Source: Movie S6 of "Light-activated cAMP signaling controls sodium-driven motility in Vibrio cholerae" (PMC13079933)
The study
The authors film swimming cells of V. cholerae O1 strain AJ10, isolated from a river in Okinawa, under different illumination, and test whether the adenylyl cyclase CyaA and its product cAMP play a part in how the cells behave. Cells are tracked to measure swimming speed and the fraction that are motile.

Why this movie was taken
It is the wild-type (WT) reference for a comparison with a cyaA deletion mutant and with that mutant given cAMP, which are shown in separate movies. It is a single panel, 500 by 500 pixels. The paper describes its motility recordings as dark-field, 60 frames per second for 10 to 20 s; cells appear bright on black and no fluorescent marker is described. Yellow labels give the strain and "Light off" or "Light on". In general, dim was below 10 and bright about 100 to 200 µmol per square metre per second; the values for this file are not stated. Image brightness may itself change with the lamp. No clock or scale bar is visible in the frames supplied.

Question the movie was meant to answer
Does the swimming of wild-type cells differ between light off and light on, and if so, how and in which cells?

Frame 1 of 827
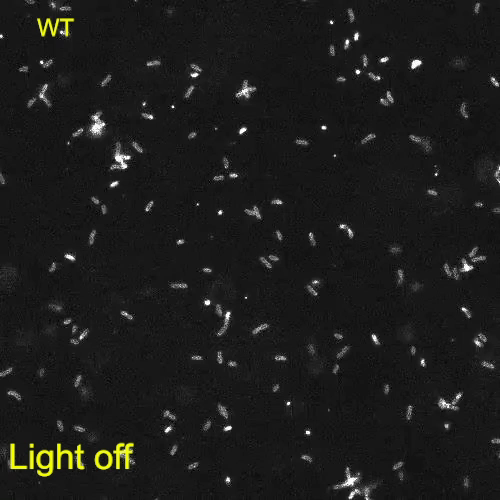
These are wild-type Vibrio cholerae, short curved rods that each normally swim with a single sheathed polar flagellum. In other work on the species, sodium ions flowing into the cell turn the flagellar motor, and reversing its rotation switches the cell between forward and backward swimming, with a flick that reorients it. Scattered light outlines the cell bodies here, but the flagella are not resolved, so motor activity has to be read from displacement. CyaA makes cAMP from ATP, and cAMP acting through its receptor CRP regulates many genes, including ones for motility and biofilm formation. The experiment asks whether light changes swimming in cells with this pathway intact, as the reference for the cyaA mutant.

With the light off, the population is mostly dispersed single cells, some longer or paired and possibly dividing, plus a few star-shaped clusters in which cells adhere to one another. Many cells lie flat and sharply focused in one plane, probably close to or on the glass, while hazy ones sit above or below it. The compact bright spots may be cells standing on end, or debris. One frame cannot separate swimmers from drifting or attached cells, so the motile fraction is still unknown.

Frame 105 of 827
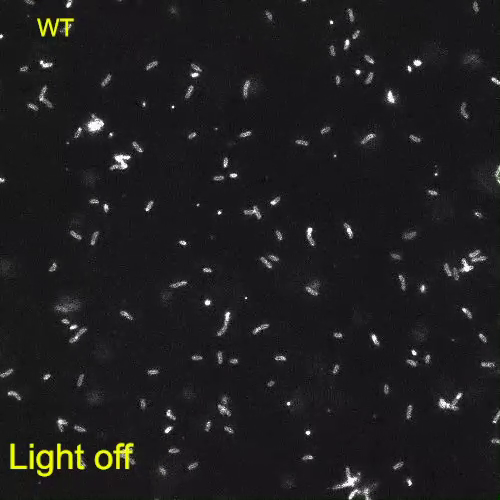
With the light still off, the wild-type population is split between cells held in place and a smaller group swimming fast along the plane of focus. Most rods keep the same position throughout, which suggests they stick to the glass. The swimmers trace long arcs, loops and near-complete circles between them. In other work, V. cholerae swimming along a surface follows curved paths (PMC8478464), so many of these cells are probably gliding just above the glass. They typically advance about 0.8 body length per 33 milliseconds, roughly 24 lengths per second if playback is real-time, far beyond Brownian motion.

One newcomer stays: between about frames 41 and 65 a cell arrives beside a held rod in the left half, then remains there, changing angle without travelling, so it has probably attached near one end. Several other held cells also pivot. Some compact bright spots are replaced in place by flat rods, supporting the idea that these were cells on end. The small cross-shaped group is reduced to one rod about halfway through, so its cells were only loosely joined or overlapping, while the larger clusters persist.

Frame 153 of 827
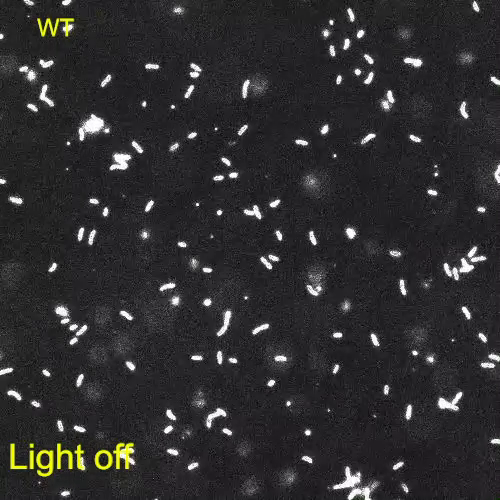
Under the "Light off" label, the wild-type population stays mixed: most rods and the larger clusters hold their places, while a minority keep moving. One rod beside a parallel neighbour swings steadily to upright by about halfway and then stays there, as if a loose contact had settled. A longer cell, with a blurred end pointing out of focus, steepens gradually before its sharp half swings flat beside a compact spot, suggesting two cells hinged end to end. Near a row of short cells, one long rod resolves into two bodies with a gap, either sisters finishing division or touching cells separating. In open space, successive cells appear at different positions, consistent with continued swimming.

The late, field-wide jump in cell and background brightness is probably a lamp or exposure change despite the label. It reveals hazy, deeper cells, so it is not evidence that more cells arrived or became motile. Most held cells do not shift with it, and one sample is too little to judge any light response.

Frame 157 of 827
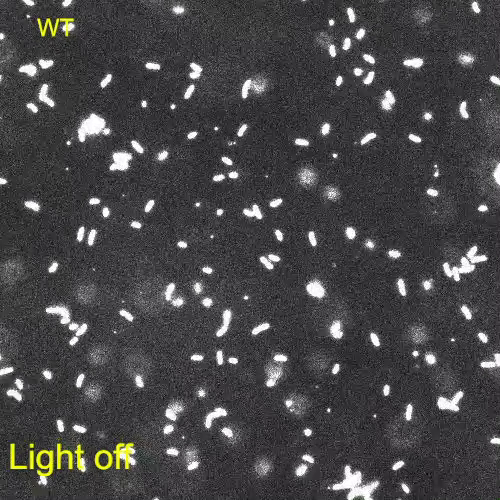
Under the "Light off" label, a swimming minority of wild-type cells can now be followed from one frame to the next. Several isolated rods, including one at the left edge and one heading toward a curved cell near the lower left, advance about one to two body lengths in steady steps while their held neighbours stay put. If the frames are real-time at 60 per second, that is too directed and fast for Brownian motion and fits propulsion by the flagellar motor.

Several hazy cells also travel, sharpening as they approach the focal plane, and one blurred patch resolves into two cells moving apart. Some deeper cells are therefore swimmers, and some apparent new contacts may only be overlaps. One rod instead swings progressively to a steeper angle with little travel, probably pivoting while tethered.

Brightness climbs further, so the earlier "jump" was the start of a ramp, probably from the lamp. Motion was already under way, and this interval is too brief to show a light response, least of all one through cAMP-CRP gene regulation.

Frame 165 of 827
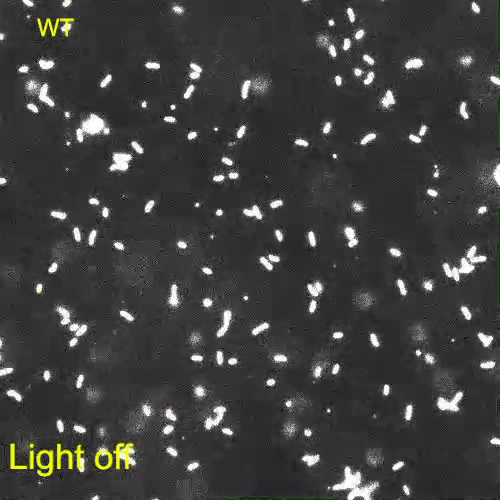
With the lights labelled off, the swimming minority of wild-type cells keeps a vigorous pace, and swimmers meet and leave held cells within a few frames. An isolated rod at the left covers between two and three body lengths in eight frames. At real-time 60 frames per second that is roughly 20 lengths per second, plausible for a polar flagellar motor.

Another rod seems to run up to a held cell, then turn sharply past it without stalling. That could be a flick at a motor reversal or a deflection by its neighbour; the unseen flagellum leaves this open.

One blurred doublet splits into a flat cell that stays and a rod that swims steadily away. A cell appears to leave an arch-shaped group, and others arrive beside held rods, so many small "groups" are brief encounters or overlaps rather than adhesion. The largest clusters persist. One of two parallel rods swings past upright in place, supporting a tether. This remains baseline motility, not a light response.

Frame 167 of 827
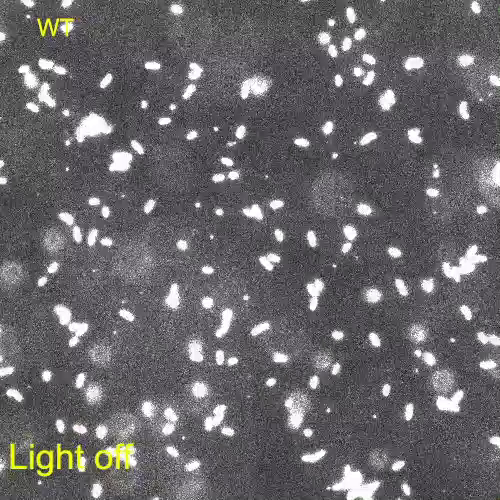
The swimming minority of wild-type cells keeps moving at its earlier pace. One rod at the left advances about two-thirds of a body length in two frames, roughly 20 lengths per second if playback is real-time. Another rod covers nearly a full length toward a held pair, so individual speeds differ, as expected if swimmers differ in motor output or in distance from the glass. Encounters stay brief: a short rod draws clear of a doublet at upper left, two cells in a V at the right edge come to lie end to end, and another cell closes onto its neighbour. Long curved cells and the large clusters hold position.

Light scattered from the cells and background rises sharply, so the apparent swelling and fusing of bodies is mostly saturation, not growth or adhesion, and deeper cells become visible as hazy discs. The lamp may be coming on before the label changes, making this a less secure dark baseline than I suggested. About 33 milliseconds is too short to judge a response.

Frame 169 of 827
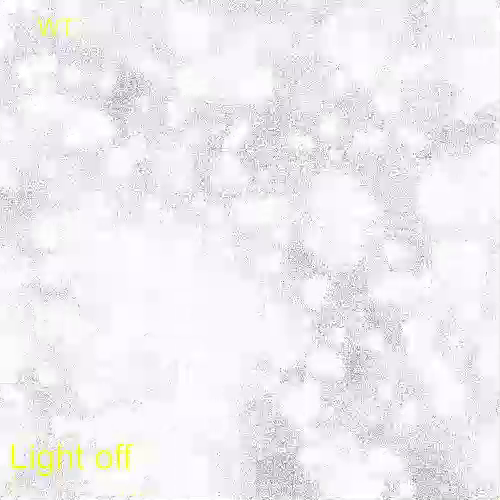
The wild-type cells cannot be followed over these two frames, because scattered light saturates almost the whole field and hides swimmers and held cells alike. The pale patches left do not reliably match the rods and clusters seen just before, so they say nothing about lysis, aggregation or arrest.

The population has probably just met the full lamp, although the label still reads "Light off". If so, exposure starts here or during the preceding ramp, and the safer dark baseline is the stretch before brightness began to rise. That timing matters for mechanism. A direct effect on the motor or its ion supply could in principle appear within a fraction of a second, whereas CRP-driven changes in gene expression usually need minutes. A change in cAMP acting without new gene expression need not be slow either: in the spirochete Leptospira kobayashii, light-made cAMP alters swimming in under a second (PMC9043183). Whether CyaA could act that fast in V. cholerae is unknown. None of this can be judged until individual cells are visible again.

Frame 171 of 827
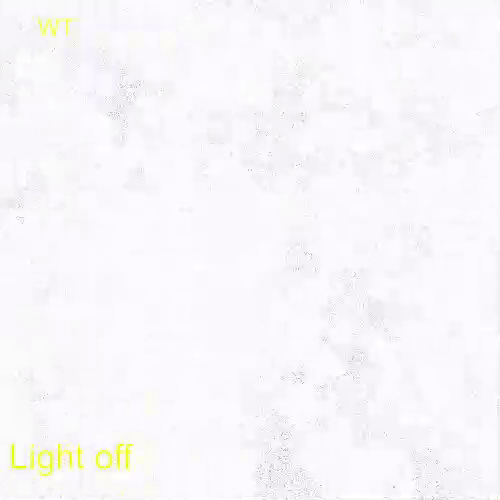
The wild-type cells are now completely hidden: saturation has spread over nearly the whole field in two frames, so neither swimmers nor held cells can be located and nothing can be said about how they respond. The few textured gaps that remain are mostly shrunken remnants of the darker areas in the previous frame, so they mark where background light was weakest, not cells.

The continued rise supports a lamp still brightening, or a camera not yet adjusted to it, although the label still reads "Light off"; the earlier suggestion that the population had already met the full lamp was therefore premature. If playback is real-time, a swimmer at the pace measured before could move about half a body length in this interval. Cells will thus have to be identified afresh when they reappear, with the large held clusters as landmarks, and a stop or turn made during this gap would go unseen.

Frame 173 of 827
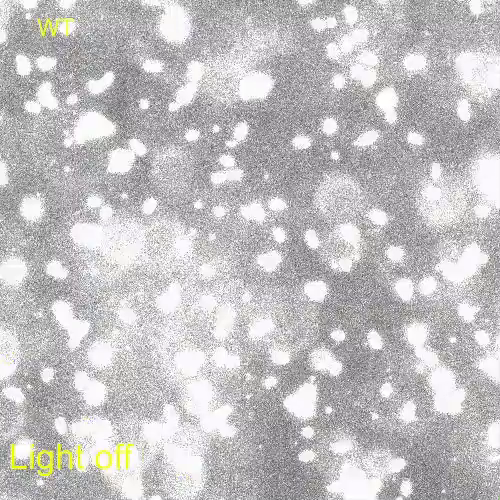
The wild-type population comes back into view as many separate bodies and a few lobed groups, so the whiteout hid the cells and did not mark mass lysis or aggregation. The lobed groups, including a star-like one at the lower edge, are probably the adherent clusters, but saturation swells every cell too much to confirm identities, count dividing pairs or tell contact from overlap. Broad hazy discs are probably cells above or below the focal plane.

Visibility returns within a single frame, and in the next the bodies in the lower centre keep essentially the same places. That fits held cells, but a single step is too short to show that swimmers have stopped. So abrupt a recovery fits a camera gain or exposure step better than any cell response, so I should not have treated the continued rise as a sign that the lamp was still brightening. With the label still reading "Light off", exposure onset remains uncertain.

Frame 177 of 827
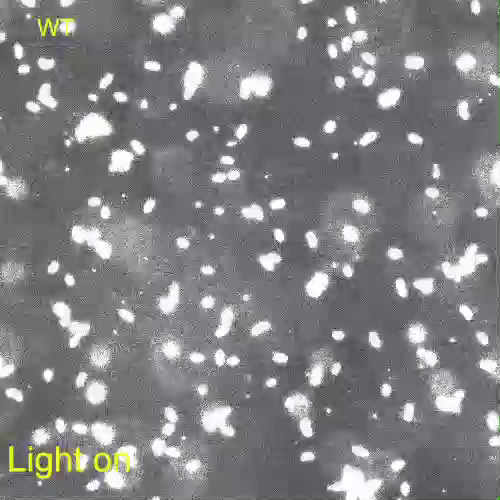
The swimming minority of wild-type cells is still moving as the label changes to "Light on", with no immediate arrest. A small cell at upper left keeps a straight course, and another right of centre moves steadily up and left. Each advances roughly half a body length or slightly more per two-frame step, close to the pre-whiteout pace. The flagellar motor evidently keeps running through the transition, while rods at upper right and the star-shaped cluster stay held.

As saturation eases, apparent aggregates resolve into brief encounters. A hazy swimmer slides off a held rod at lower left, and a rod draws away from its neighbour near the upper left edge.

Swimmers do not move over the last single-frame step, but their simultaneous stillness suggests a repeated image, so the one-step stillness I took as fitting held cells carries little weight. Exposure may predate the label, and this fraction of a second cannot test a slower, cAMP-dependent response.

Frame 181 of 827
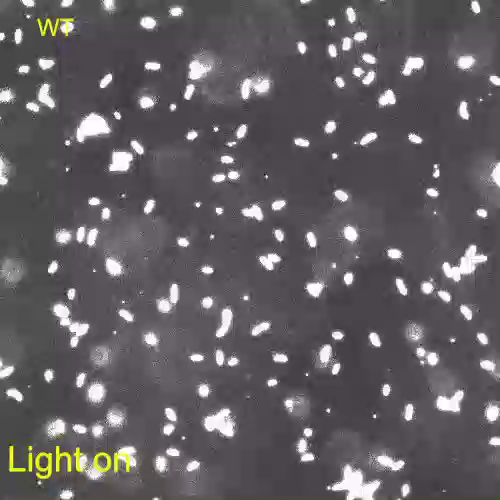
The swimming minority of wild-type cells keeps going under "Light on". One cell at lower left of centre and another right of centre hold straight courses, each covering about one and a half body lengths over the interval. If playback is real-time, that is roughly 20 lengths per second, near the earlier estimate. With different cells and repeated images, including the last one here, it is not evidence of speeding up.

A chain-like group left of centre comes apart: two parallel rods stay, while one cell moves left and another swims down and right. Two swimmers therefore probably overlapped or brushed past held cells. Near the large star-shaped cluster, a rod instead swims up to a stationary neighbour and lies end to end with it; adhesion would need a longer stay.

Apparent cell shrinkage reflects easing saturation. Flagellar propulsion clearly survives the first moments of labelled light, but slower cAMP-dependent effects remain untested.

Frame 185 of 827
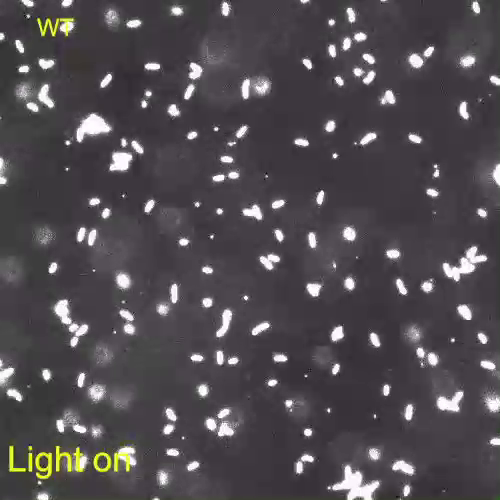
The swimming minority of wild-type cells keeps its propulsion in the first moments of labelled light, and several cells swim into held neighbours. At lower left, one rod advances down and right by over a body length in even steps, while a rounder cell crosses open space to lie beside a held rod and another merges into a chain-like group. Similar approaches right of centre end in overlap. These may be touches or cells passing at different depths; none yet shows adhesion.

The swimmer right of centre that was heading up and left bends downward as its body swings steeper. That could be a flick after motor reversal or a wall-induced turn, and one turn says nothing about light altering reversal rate. A hazy cell at lower left blurs further as it travels, probably leaving the focal plane.

The lower-central cluster resolves into separate rods as saturation eases, so its compactness was partly glare. The last image repeats the one before, so its stillness is not arrest.

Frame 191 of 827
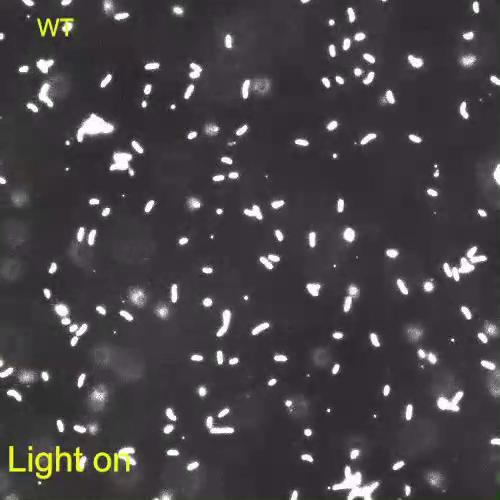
Several wild-type swimmers leave held neighbours under "Light on", so propulsion continues and most of these contacts are passes, not captures. Left of centre, a short cell leaves a held rod and travels about three body lengths up and left. A rod also emerges from the upper end of the chain-like group, so the merger I described there was probably an overlap or brief touch. Right of centre, another draws away upward and leaves a flat rod in place, while one near the top runs straight downward about two lengths.

Over the whole interval this implies roughly 20 to 30 lengths per second if playback is real-time. Similar displacements over one, two and three frames suggest repeated images, so the difference from earlier estimates does not show acceleration.

The cell that turned downward now bends rightward, perhaps through surface-induced curvature or another reorientation. Two cells blur as they travel, probably swimming out of focus. Most rods and the large clusters stay held; any slower cAMP-dependent effect remains untested.

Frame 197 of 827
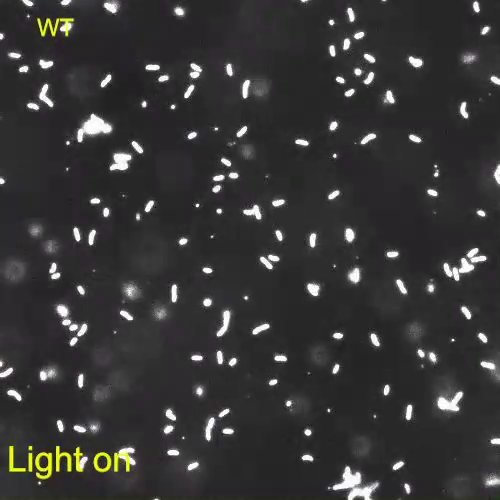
The swimming minority of wild-type cells keeps its pace under "Light on", and individual cells can be followed passing held neighbours. A rod leaves the three-lobed group at upper left and swims away, so that lobe was a visitor. Another swimmer slips past a held rod at upper right. The downward runner near the top continues almost straight, covering about two body lengths in six frames, near 20 lengths per second if playback is real-time.

Left of centre, a hazy cell sharpens as it reaches the focal plane, leaves a compact spot behind and closes on three held rods, while a second hazy swimmer passes the rod above them and stays out of focus. One rod right of centre swings through well over a right angle while travelling only about a length, perhaps reorienting after motor reversal or pivoting at the glass.

Most rods and the large clusters hold position. No light-dependent arrest is evident; a slower cAMP-dependent effect remains untested.

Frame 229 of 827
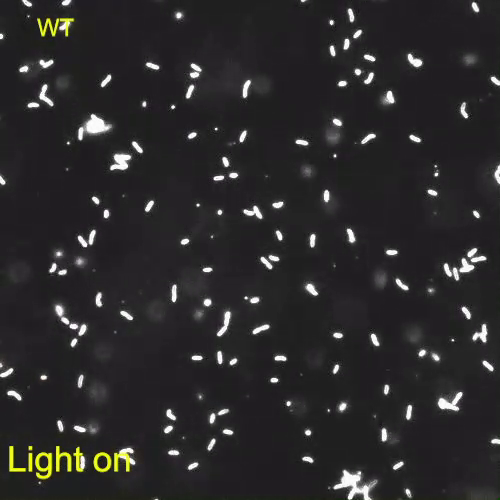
At least one held wild-type cell still has a working motor under "Light on". In the near-parallel pair at left, one rod turns counterclockwise through slightly more than half a turn while its centre traces a small arc and its neighbour stays put. Brownian motion should rock a tethered cell back and forth, so this steady one-way turning points to a cell anchored near one end and cranked by its flagellum, at about one turn per second if playback is real-time. It strengthens the tether idea from earlier notes and means "held" cannot be equated with non-motile.

Swimmers also keep passing through. The lowest member of the small group left of centre slides past a held rod and is soon gone, another brief visit. The long body near the bottom is now two separated rods, either sisters parting or touching cells coming apart.

Most rods and the large clusters hold position, and swimmers still come and go, so roughly the first second of labelled light brings no obvious arrest.

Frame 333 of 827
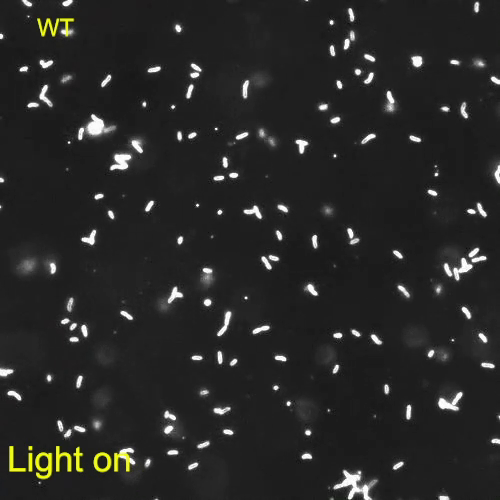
Wild-type swimmers do not arrest in the light; some now go faster than in the dark stretch. From about 1.3 seconds after the label changed, if playback is real-time, tracked cells typically cover one body length per 33 milliseconds, roughly 30 lengths per second against about 24 with the light off. Close to half exceed 32 lengths per second, a pace reached by only about one in fifteen dark tracks. They cross several parts of the field, so this is not one cell counted repeatedly. A light-driven rise in motor output would explain it, but the sample is small and faster individuals could simply have swum in.

A small rod near the left edge shifts between flat, upright and nearly end-on in place, probably flexing about a tether. The one-way rotor of the left pair turns on by more than another sixth of a turn after the previous note, then wavers and settles flat against its neighbour.

Right of the upper centre, a swimmer meets a held rod end-on by midway, and the resulting T persists for nearly a second, a candidate for attachment, though one event cannot be credited to light. Large clusters stay put.

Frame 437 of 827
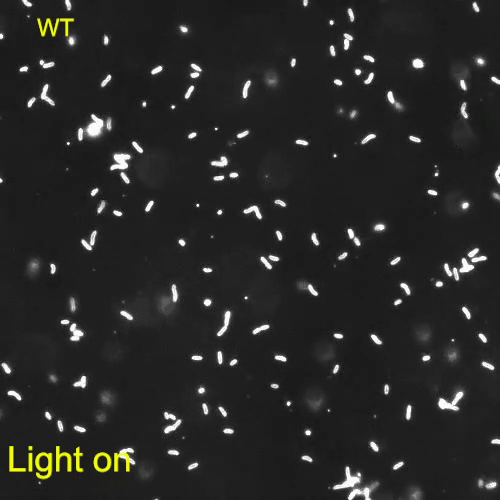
About 4.3 seconds after the label changed, if playback is real-time, wild-type swimmers still meet and leave held cells, so labelled light has not produced an obvious arrest. The T-shaped pair I proposed as an attachment loses its visitor early in the interval, leaving only the flat rod, so that contact lasted about a second and was not stable adhesion. At lower left, the curved cell gains and loses a partner twice, and a forked pair drops to one rod.

That remaining rod then rocks both ways in place, which fits Brownian motion or a motor switching direction at a tether. In the nearby group of short cells, one rod instead turns steadily clockwise by well over a quarter turn and ends against its neighbours. One-way turning favours flagellar drive, though sparse sampling could hide faster rotation.

The star cluster holds its place while an outer arm swings upright, so its peripheral cells are only loosely anchored. Neither motile fraction nor a slower cAMP-dependent effect can be judged.

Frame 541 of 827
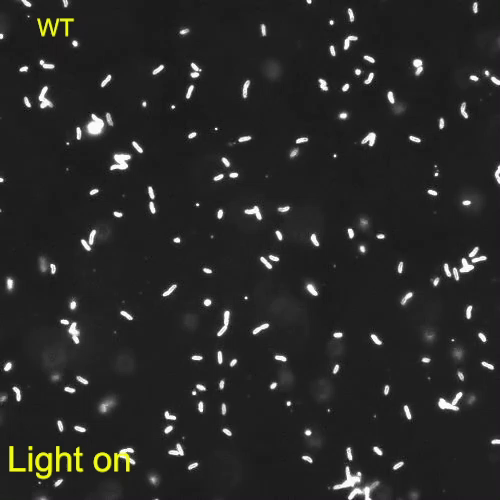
Six seconds after the label changed, if playback is real-time, wild-type swimmers still pass through and some confined cells show clear motor drive. Left of the star-like cluster on the right, a short cell spins clockwise beside two held rods, making about one and a quarter turns in 0.57 seconds while its centre stays within a body length. That is over two turns per second in one direction, far too steady for Brownian rotation. It then widens into loops and moves off, so it was circling tightly at the surface and not permanently anchored. In other work, tight orbits reflect strong binding of MSHA pili to the surface (PMC4624765); no pili are seen here.

The two held rods pivot in opposite senses: the upper swings counterclockwise past upright, then settles, while the lower turns clockwise by nearly a quarter turn before easing back. This argues against a shared flow and for separate tethers, though Brownian rotation could turn loosely attached rods this far in a second or two. Visitors gathering beside them midway are mostly soon gone.

In a pair closer to the centre, the lower rod becomes a compact spot, probably tipping onto its end. The arch-shaped group and large clusters persist.

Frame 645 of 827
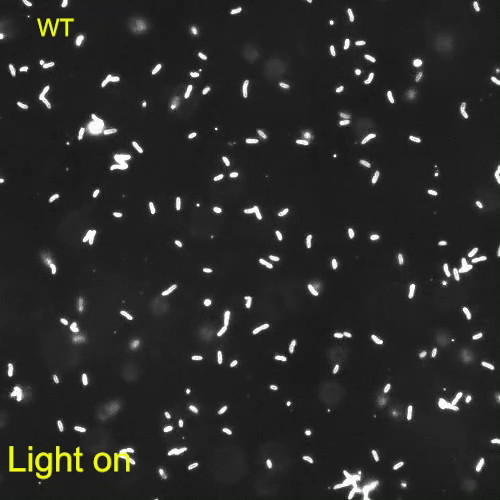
About 7.8 seconds after the label changed, if playback is real-time, wild-type swimmers still come and go and anchored cells still turn, so labelled light brings no obvious arrest. Right of the upper centre, the arch-like pair is a held curved rod with a passing visitor. The visitor swims clear within about 0.15 seconds; it or another cell touches the rod again almost at once, slides along its side and leaves after about 0.4 seconds. The curved rod never moves. Swimmers can thus run along a neighbour and double back to it without sticking. The central arch is a different group and stays joined.

Nearer the centre, a compact spot keeps almost the same place, then gradually becomes a flat rod. This is probably the cell that tipped onto its end earlier, now lying down again, so its anchorage allows tilting. A held rod to its left swings slowly through upright, which Brownian motion could explain. The star-shaped cluster stays put while an outer arm shifts. A slower cAMP-dependent change cannot be excluded.

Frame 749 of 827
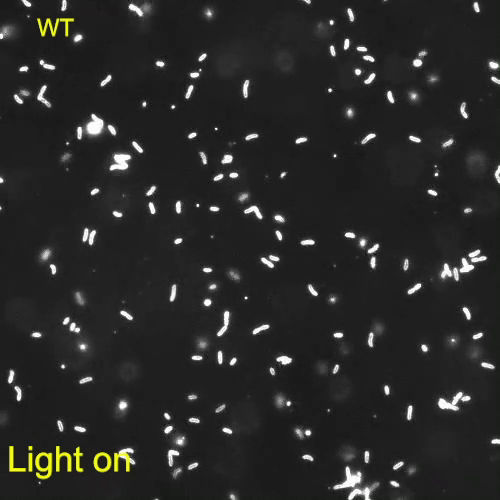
Wild-type swimmers linger around anchored cells about 9.5 seconds after the label changed, if playback is real-time, so labelled light has still produced no obvious arrest. Right of centre, visitors gather around one held rod. Some leave, but others stay within two or three body lengths for much of a second, meeting the rod and turning back. This looks like repeated local turning, and no stable clump forms. In other work V. cholerae reverses after runs that are often near a tenth of a second (PMC8478464), which could keep cells in such a small area; weak contact with the glass could too.

Just below centre, a held rod turns counterclockwise from upright to flat while a nearby rod tilts clockwise, so the two are probably tethered separately. A flagellar motor could drive this, but Brownian rotation allows turns this slow. Left of them, another rod swings nearly flat, meets a visitor and is upright once it leaves, so contact or its own turning may have moved it.

The central arch stays joined. The star cluster keeps its core while its outer arms shift. Slower cAMP-dependent effects remain unmeasured.

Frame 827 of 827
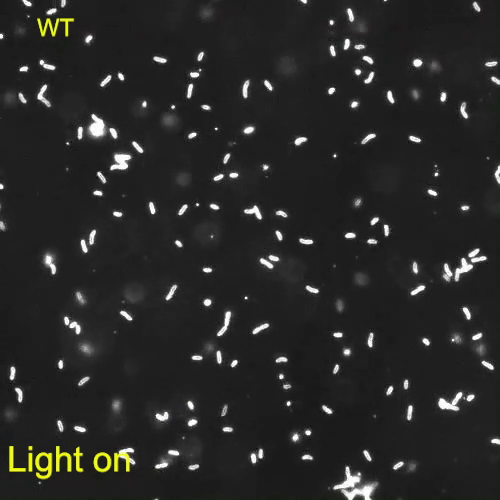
Wild-type cells still swim, reverse and pivot about 10.8 seconds after the label changed, if playback is real-time, so the recording ends without arrest in light. Just below centre, a curved rod stays put while two small cells beneath it separate from it, lie side by side, line up, then become compact spots. They are probably loosely touching or tethered cells tipping around each other, though visitors could be swapped between samples.

To their right, a rod shuttles: it runs a little over two body lengths one way, comes back in about 0.13 seconds and sets off again along the same line within another 0.1 second. That fits back-and-forth swimming by a motor switching direction, so its matching positions near the end are not a pause. In several crowded places swimmers now draw short, jagged paths in place of long arcs.

A held rod farther up is joined briefly by a visitor and lies flatter once it leaves, fitting a push by contact. The central arch and large clusters persist.

Swimming speed is now back near its dark value, about 25 lengths per second. CyaA's role needs the mutant and cAMP movies.

